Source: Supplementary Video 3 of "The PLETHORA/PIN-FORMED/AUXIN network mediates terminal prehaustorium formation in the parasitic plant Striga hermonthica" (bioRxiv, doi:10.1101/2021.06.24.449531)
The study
The authors examine how the root of germinated Striga develops after germination, looking at cell division, auxin, cytokinin and PIN auxin transporters, and model auxin transport.

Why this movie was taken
It is one of three videos in which germinated Striga is placed with an Arabidopsis thaliana root carrying DR5::vYFP, a reporter of high auxin response (yellow). The Striga came from field-collected seed and is not described as carrying a reporter, so yellow there cannot be assumed to be DR5. Left: YFP over the transmitted-light image. Right: YFP channel alone as a 3D view in a grid box. The plants are not labelled; the long root at the top is presumably Arabidopsis and the lower object Striga. Methods for the 3D time-lapses: Z-stacks of 104 slices, 50 time frames, 10x objective. Printed clock 0 to 12 h; scale bar 50 µm (left panel).

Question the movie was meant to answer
Does DR5::vYFP signal in the Arabidopsis root change over time with Striga nearby, and if so, when, in which tissues, and how does this relate to the position of the Striga root?

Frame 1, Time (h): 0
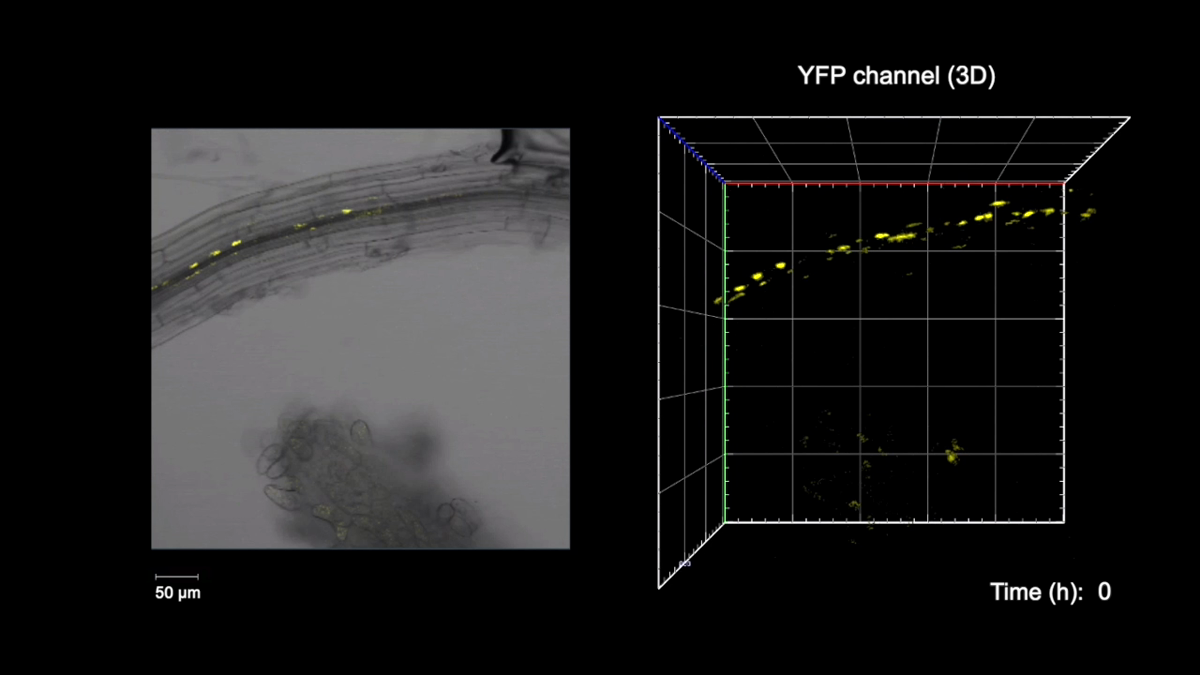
Two plants share this chamber: an Arabidopsis root and, presumably, the root of a germinated Striga, an obligate parasite that must reach a host root and join its vascular system. In the Arabidopsis root, long files of epidermis, cortex and endodermis surround the stele, where PIN and AUX/LAX carriers move auxin along the organ. DR5::vYFP reports transcriptional auxin response, not auxin itself, and because the fluorescent protein must be made and mature, it lags the hormone by an hour or more. In Arabidopsis generally, a local rise of DR5 in xylem-pole pericycle precedes lateral root founding, so new signal need not mean a response to the parasite.

At the start, auxin response is confined to the stele: short, separate bright spots, probably nuclei or small cells of pericycle or vascular tissue, follow the dark central strand, while the outer layers are essentially silent. The long, vacuolated cells indicate differentiated root, away from the meristem. The presumed Striga, a mass with loose, rounded cells at its surface, lies roughly 120–135 µm away without visible contact. Its faint, scattered signal is probably autofluorescence. Any early influence would therefore have to cross the medium. The test is whether response strengthens or spreads outward, especially on the side facing Striga.

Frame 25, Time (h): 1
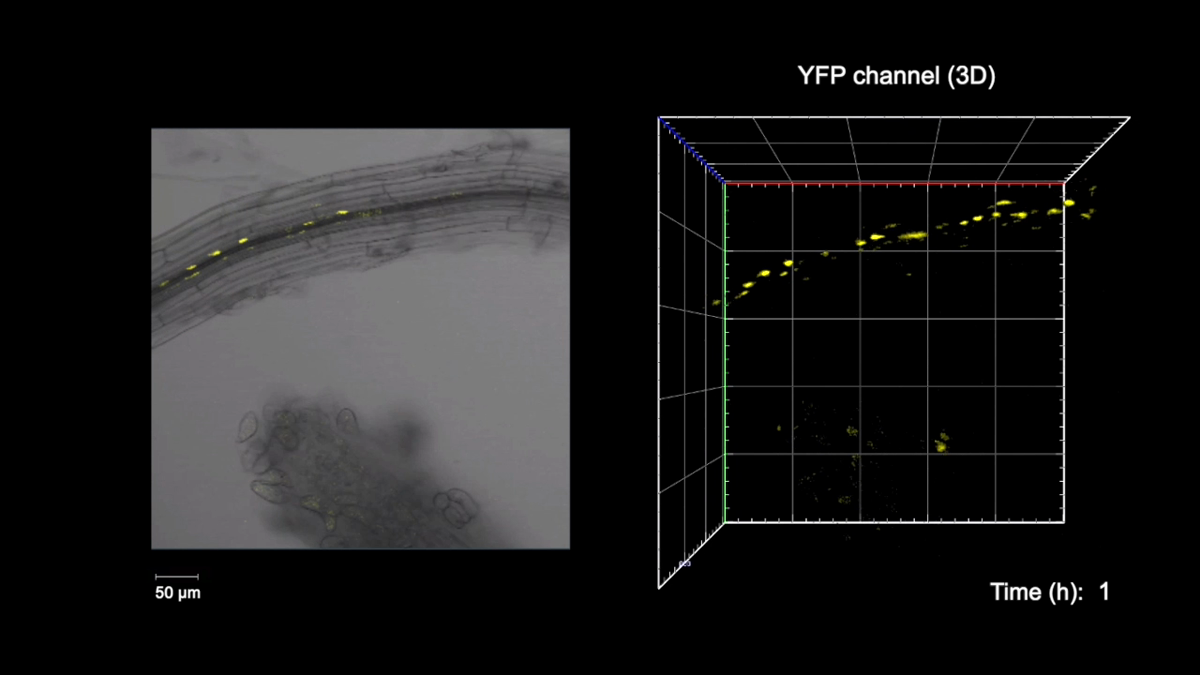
The Arabidopsis root keeps its auxin response inside the stele through the first hour: DR5 spots still follow the vascular strand, and cortex and epidermis facing the Striga remain essentially silent. There is no sustained strengthening on that side. Neighbouring spots shift by small amounts in different directions along the root, which would fit nuclei moving within long cells, since the surrounding walls move by under 1–2 µm. A bright spot gained at the far end of the root is weak evidence for new response, because a dark object, probably an air or liquid boundary, clears from that region at about the same time.

The presumed Striga advances roughly 20 µm, mostly toward the root, with its tip cells and their weak fluorescence travelling together. A pair of loose cells on its flank, well behind the tip, moves only about 12 µm, so the object is not simply drifting as a rigid body. Elongation of the tissue between them, added to a push or turn of the whole end, would explain this. More than 100 µm still separates the plants, and reporter lag could hide a very early auxin response.

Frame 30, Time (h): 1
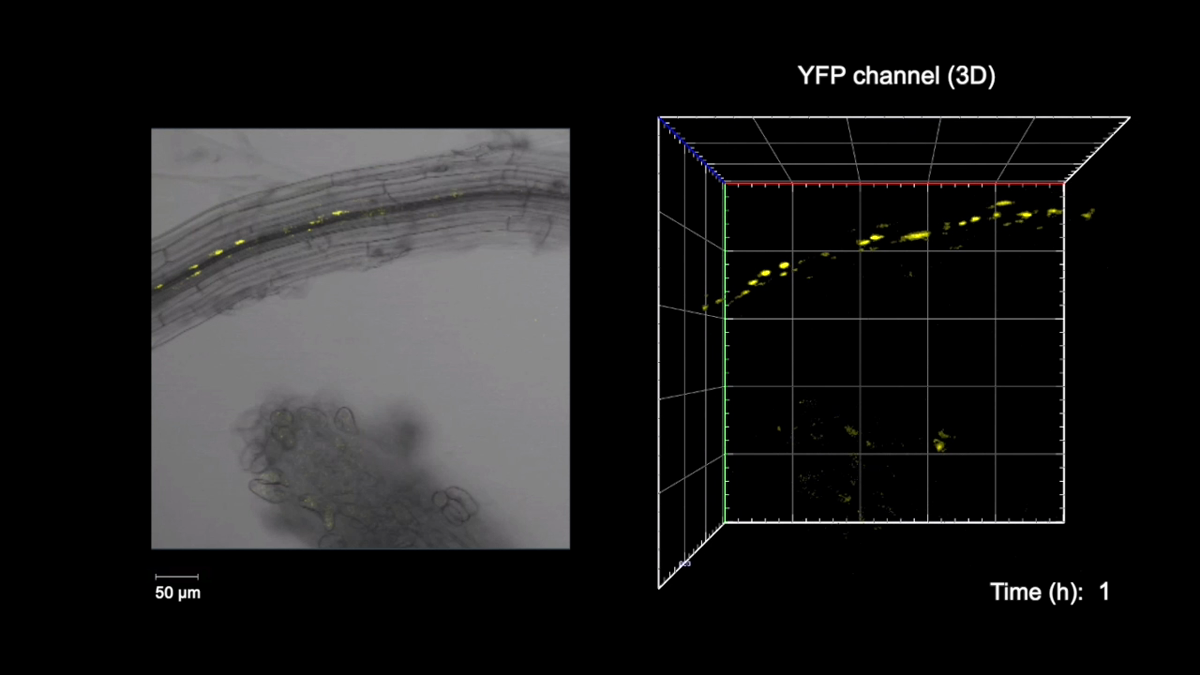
The Arabidopsis root still holds its auxin response in the stele, with no sustained gain and no spread into the cortex or epidermis facing the parasite. Individual DR5 spots shift by a few micrometres, some neighbours in opposite directions along the vascular strand, while the surrounding cell walls stay in place. That weakens whole-root movement as the explanation and favours reporter-bearing nuclei being carried along elongated cells, probably by the actin cytoskeleton, although changes in focus could contribute. The bright spot noted earlier at the far end of the root has gone, so it was not a lasting new response.

The presumed Striga keeps advancing: its tip moves about 3 µm nearer in roughly a quarter of an hour, only slightly slower than its average over the first hour. The small step therefore reflects the short interval, and the motion looks continuous, as slow elongation or a steady push from behind would be. Its weak, patchy fluorescence is unchanged, leaving no sign yet of a host response linked to the parasite's position.

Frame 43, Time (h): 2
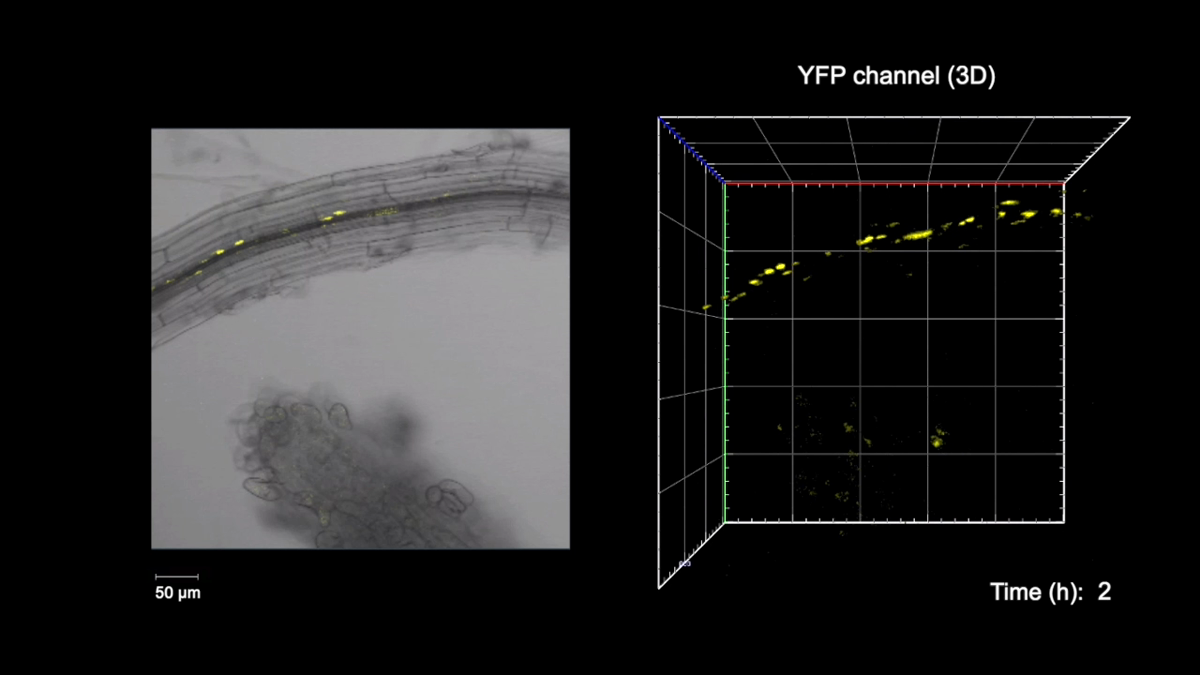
The Arabidopsis root still confines its auxin response to the stele at 2 h, and the cortex and epidermis facing the parasite stay silent. One stelar spot beside a bright neighbour looks stronger over the transmitted image, but the 3D view already showed both at 1 h. This is better explained by a small focus change, which also sharpens nearby cell walls, than by new DR5 expression. Elsewhere, two neighbouring spots draw closer together while the root itself stays in place. This again fits nuclei moving within long cells and needs no change in auxin.

The presumed Striga advances by about 9 µm, mostly toward the root. Its tip cells, the loose cells on its flank and its weak fluorescence all move by nearly the same amount, which suggests that the whole visible end is being displaced, by elongation farther behind or by settling, rather than by expansion of individual surface cells. Roughly 100 µm still separates the plants. By now reporter lag is a weaker explanation for the silence, so any early signal from the parasite is probably absent, weak or below DR5's threshold.

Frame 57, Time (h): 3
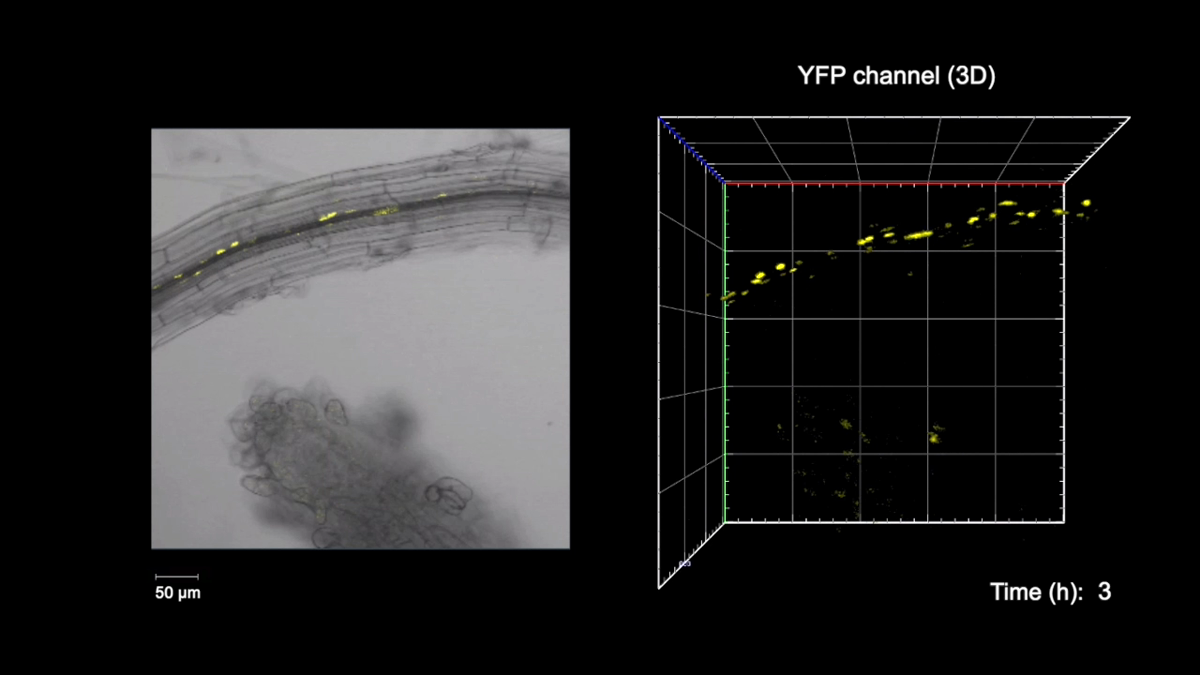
The Arabidopsis root still confines its auxin response to the stele at 3 h; the cortex and epidermis facing the parasite remain silent. Within the stele, two neighbouring DR5 spots in the middle of the root close up until they nearly merge, and a pair further along also draws together, while surrounding cell walls hold their places. Nuclei travelling within adjacent long cells remain the likeliest cause. One bright spot appears at the far end of the root and persists to the end of this interval, unlike the earlier transient one. It could be new response in a single stelar cell or a nucleus entering the imaged volume, but it lies away from the part of the root nearest the parasite.

The presumed Striga tip advances another 7 µm or so, more toward the host than along it, while the loose cell pair on its flank moves only about 3 µm. This unequal movement fits elongation of the tissue between them better than drift of a rigid body. About 95 µm still separates its sharply focused cells from the host.

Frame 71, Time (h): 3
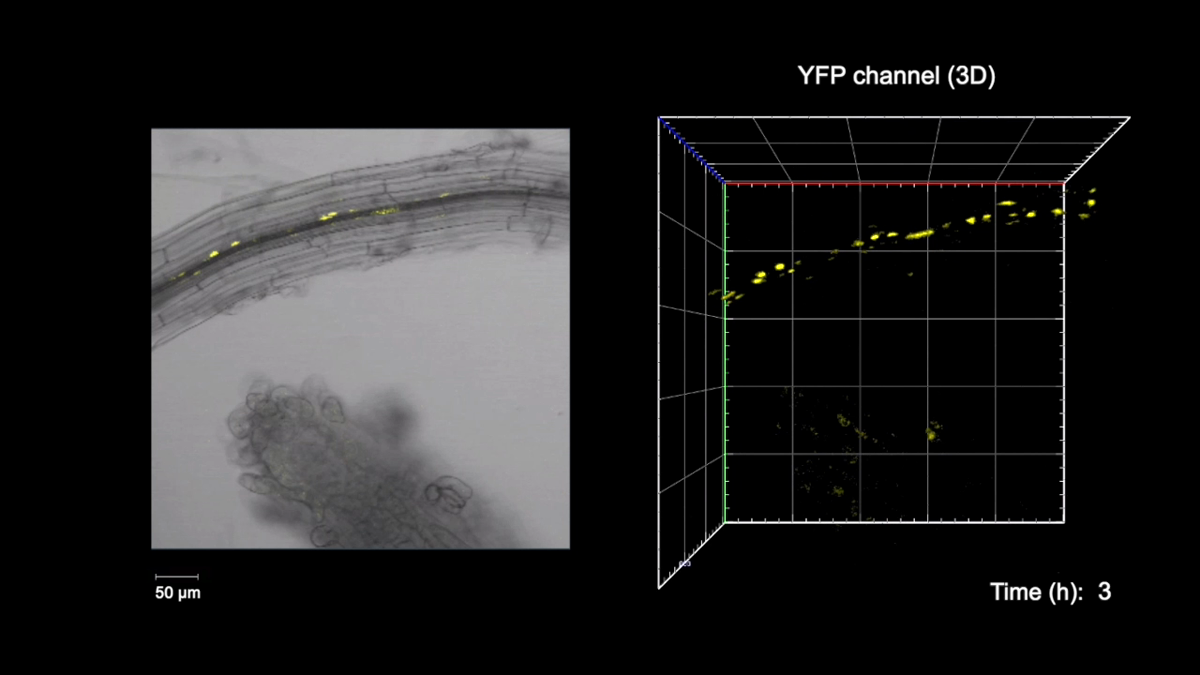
The Arabidopsis root keeps its auxin response in the stele, with no lasting gain and no spread into the cortex or epidermis facing the parasite. What changes is the position of individual DR5 sources. In the stretch where two spots had nearly merged, they now lie apart, one bright and one dim, and elsewhere a spot slides several micrometres away from its neighbour while the cell walls stay put. Such reversals suit nuclei moving back and forth in long stelar cells, and nothing here suggests cells fusing or dividing.

The bright spot at the far end of the root fades almost completely and then returns, so my earlier view of it as possible new response is weakened. The YFP used here is generally too stable to vanish and be remade that fast; the source probably drifts in and out of the imaged volume.

The presumed Striga tip advances about 5 µm, chiefly toward the host, while the loose pair on its flank moves less than 2 µm. The tissue between is therefore probably lengthening slowly, although a bend or tilt could contribute, and the gap remains open.

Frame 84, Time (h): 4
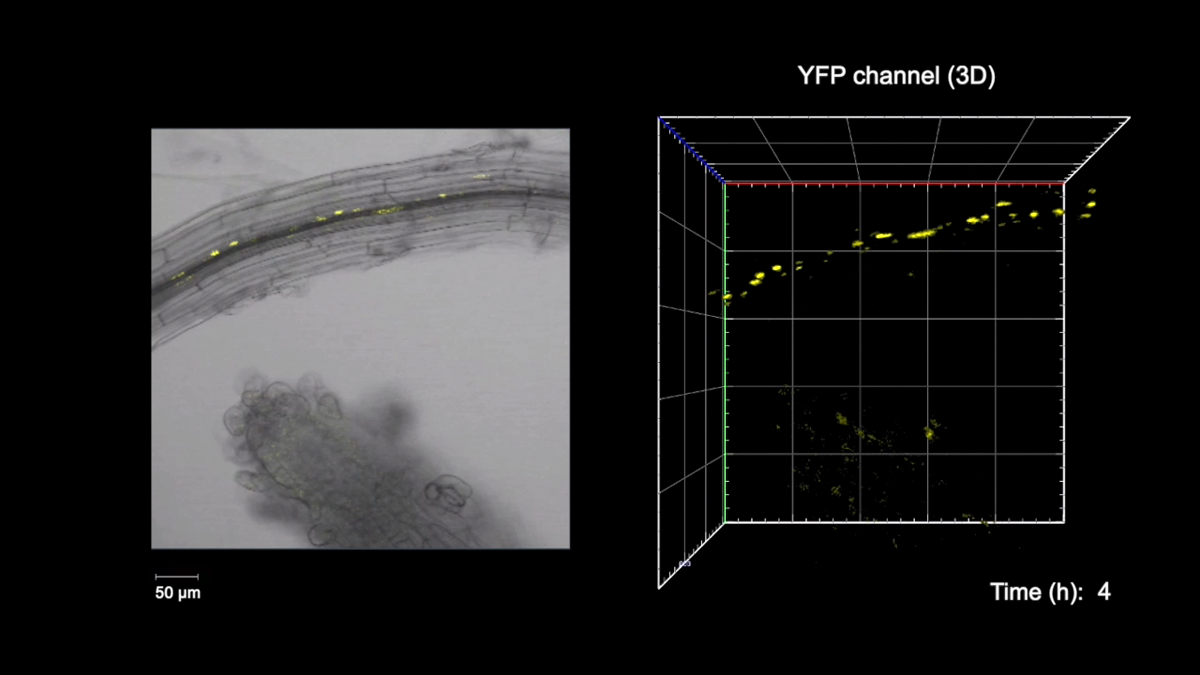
The Arabidopsis root still confines its auxin response to the stele at 4 h, with no sustained gain there and none in the cortex or epidermis facing the parasite. One mid-root DR5 source moves about 5–8 µm along the stele, away from one neighbour and toward the next, until the 3D view shows the latter pair as a single elongated signal. The cell walls stay put, so a nucleus migrating within a long cell remains the best reading, and the merged signal is probably overlap along the line of sight rather than stronger response. A streak emerging in the overlay on the root flank away from the parasite was already present in the 3D view, so it fits a source entering the focal plane, not new expression.

The presumed Striga is still advancing: its tip gains 4–6 µm, mostly toward the host, while the loose pair on its flank, roughly 190 µm behind, moves only about 1 µm. The rear has almost stopped, so the advance now comes mainly from tissue within view, probably by cell elongation. Its sharply focused cells lie roughly 90 µm from the host, and blurred cells at another depth nearer 70 µm. No parasite-linked auxin response accompanies this approach.

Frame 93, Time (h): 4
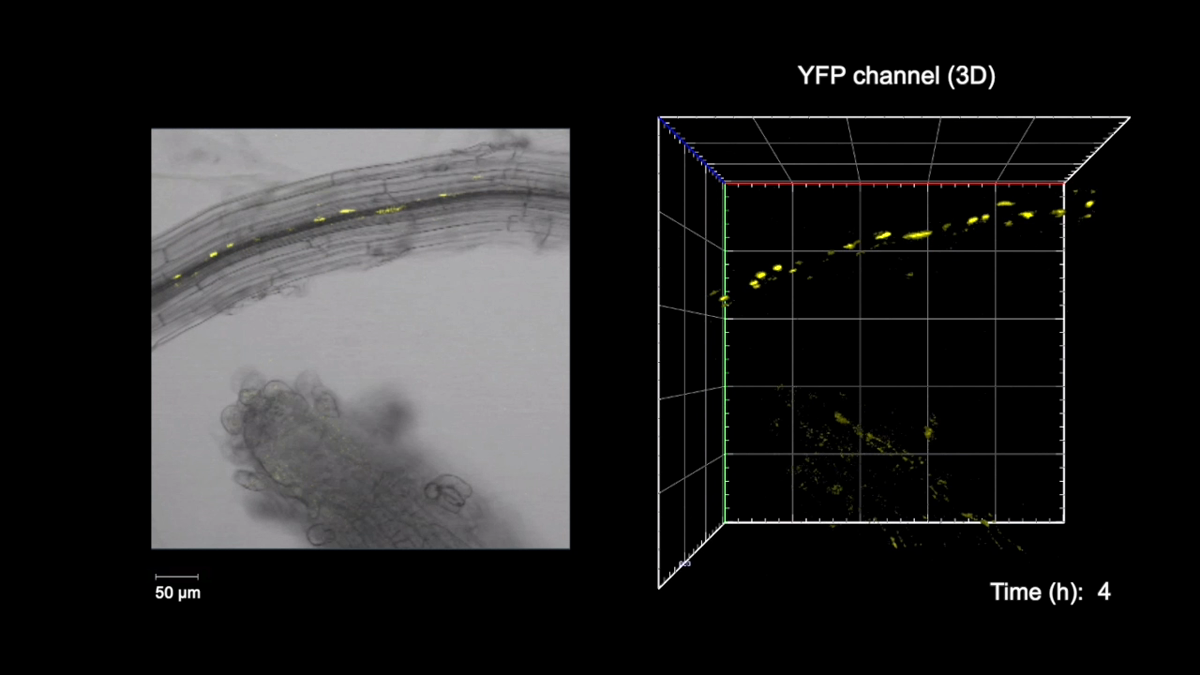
The presumed Striga, not the host, shows the main change. Its weak fluorescence rises gradually in the 3D view and resolves into broken lines along the root's long axis, while in the focal plane it gains only a little. The host's dim spots do not brighten in parallel, so higher detector gain is unlikely. The alignment suggests longitudinal walls or an inner cell file, either becoming more autofluorescent or tilting into the imaged volume. Without a known reporter in Striga, this cannot be read as auxin response. The surface cells shift by only a few micrometres and the gap stays open, so there is no rapid growth toward the host.

The Arabidopsis root keeps its auxin response in the stele, with the facing cortex and epidermis silent. Several DR5 sources slide along the strand in opposite directions, as migrating nuclei would. Two spots merge in the overlay and one near the end of the root brightens there, but the 3D view shows no matching gain, which favours movement through the focal plane over new expression.

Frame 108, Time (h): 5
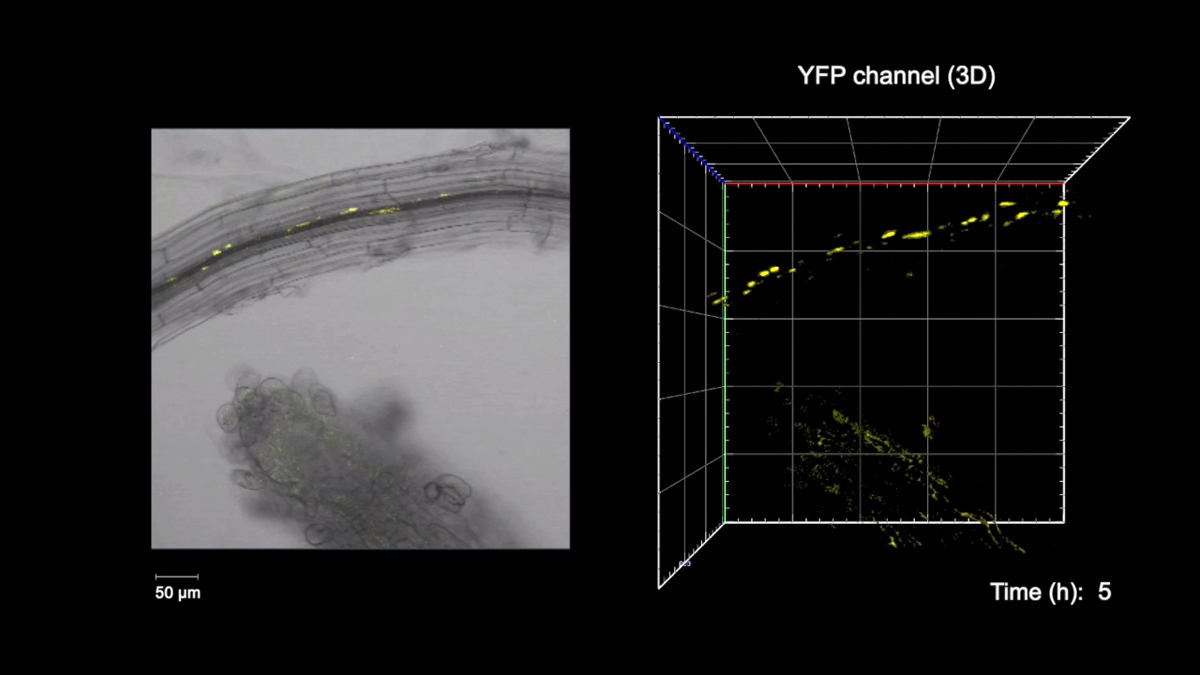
The presumed Striga keeps gaining weak fluorescence at 5 h. In the 3D view, its broken longitudinal lines become more continuous and speckle increases near the tip. The focal plane now brightens too, which makes tilt alone less convincing. Phenolics accumulating in walls or vacuoles could do this, but that is a guess, and it cannot be read as auxin response. The tip cells advance about 5 µm toward the host and the gap remains open.

The Arabidopsis root still confines its main auxin response to the stele. Two mid-root DR5 sources separate: one slides about 7 µm along the strand while its neighbour stretches into a thin streak the opposite way, as nuclei squeezed along narrow cells might. At the far end, a bright source seems to travel roughly 30 µm, mostly in one quick step, though replacement by another source is possible. A faint off-stele speck on the Striga-facing flank is slightly brighter than at the start but remains far weaker than the stelar sources; it lies near a dark surface patch and is probably autofluorescence. There is still no clear parasite-linked response.

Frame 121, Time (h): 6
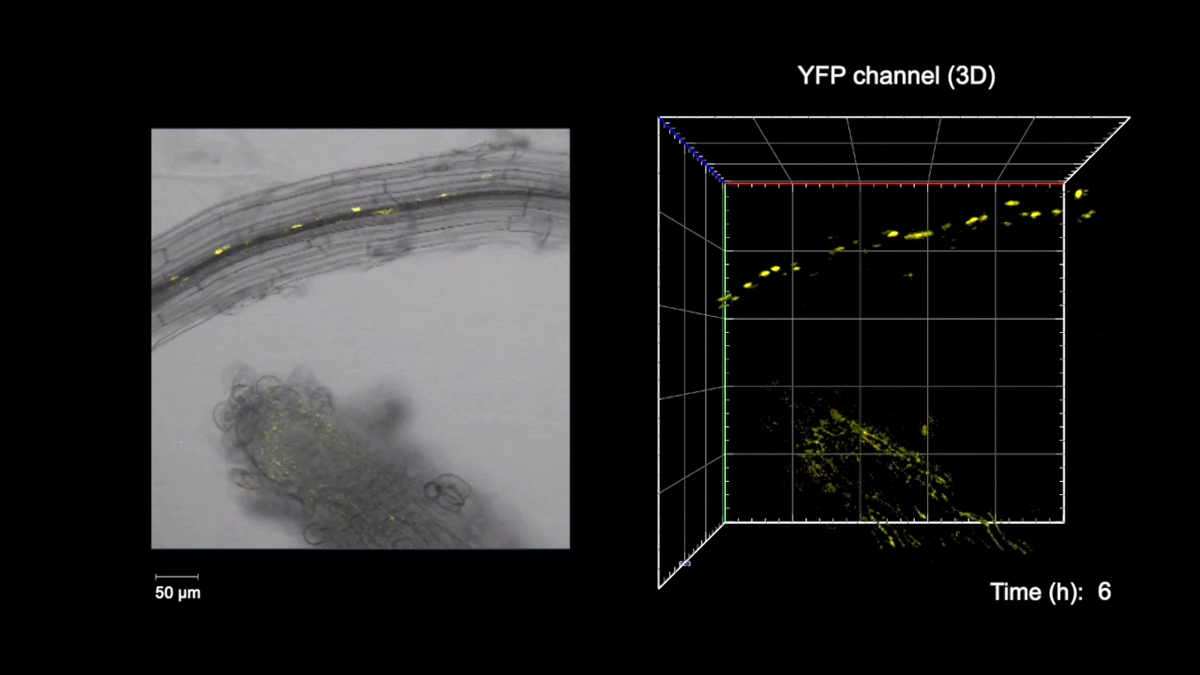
The presumed Striga is still gaining weak fluorescence at 6 h. The 3D view now fills in around the tip with a fine network, and the longitudinal lines on both flanks of the root become clearer. The focal plane brightens along with it, though the host's dim sources do not. The pattern suggests many cells, perhaps their walls or peripheral contents, becoming more autofluorescent; a role for stress or phenolics is a guess. The surface cells shift only about 5 µm and the gap remains.

The Arabidopsis root shows no new auxin response facing the parasite. A mid-root DR5 source slides about 5 µm, and a nearby streak condenses into a compact spot without brightening in 3D, as a deformed nucleus rounding up might. On the opposite flank, a source brightens in the overlay but was already strong in 3D, so it is probably entering focus. The bright source at the far end moves obliquely to the strand, so migration along one stelar cell is now less certain there; depth movement could contribute.

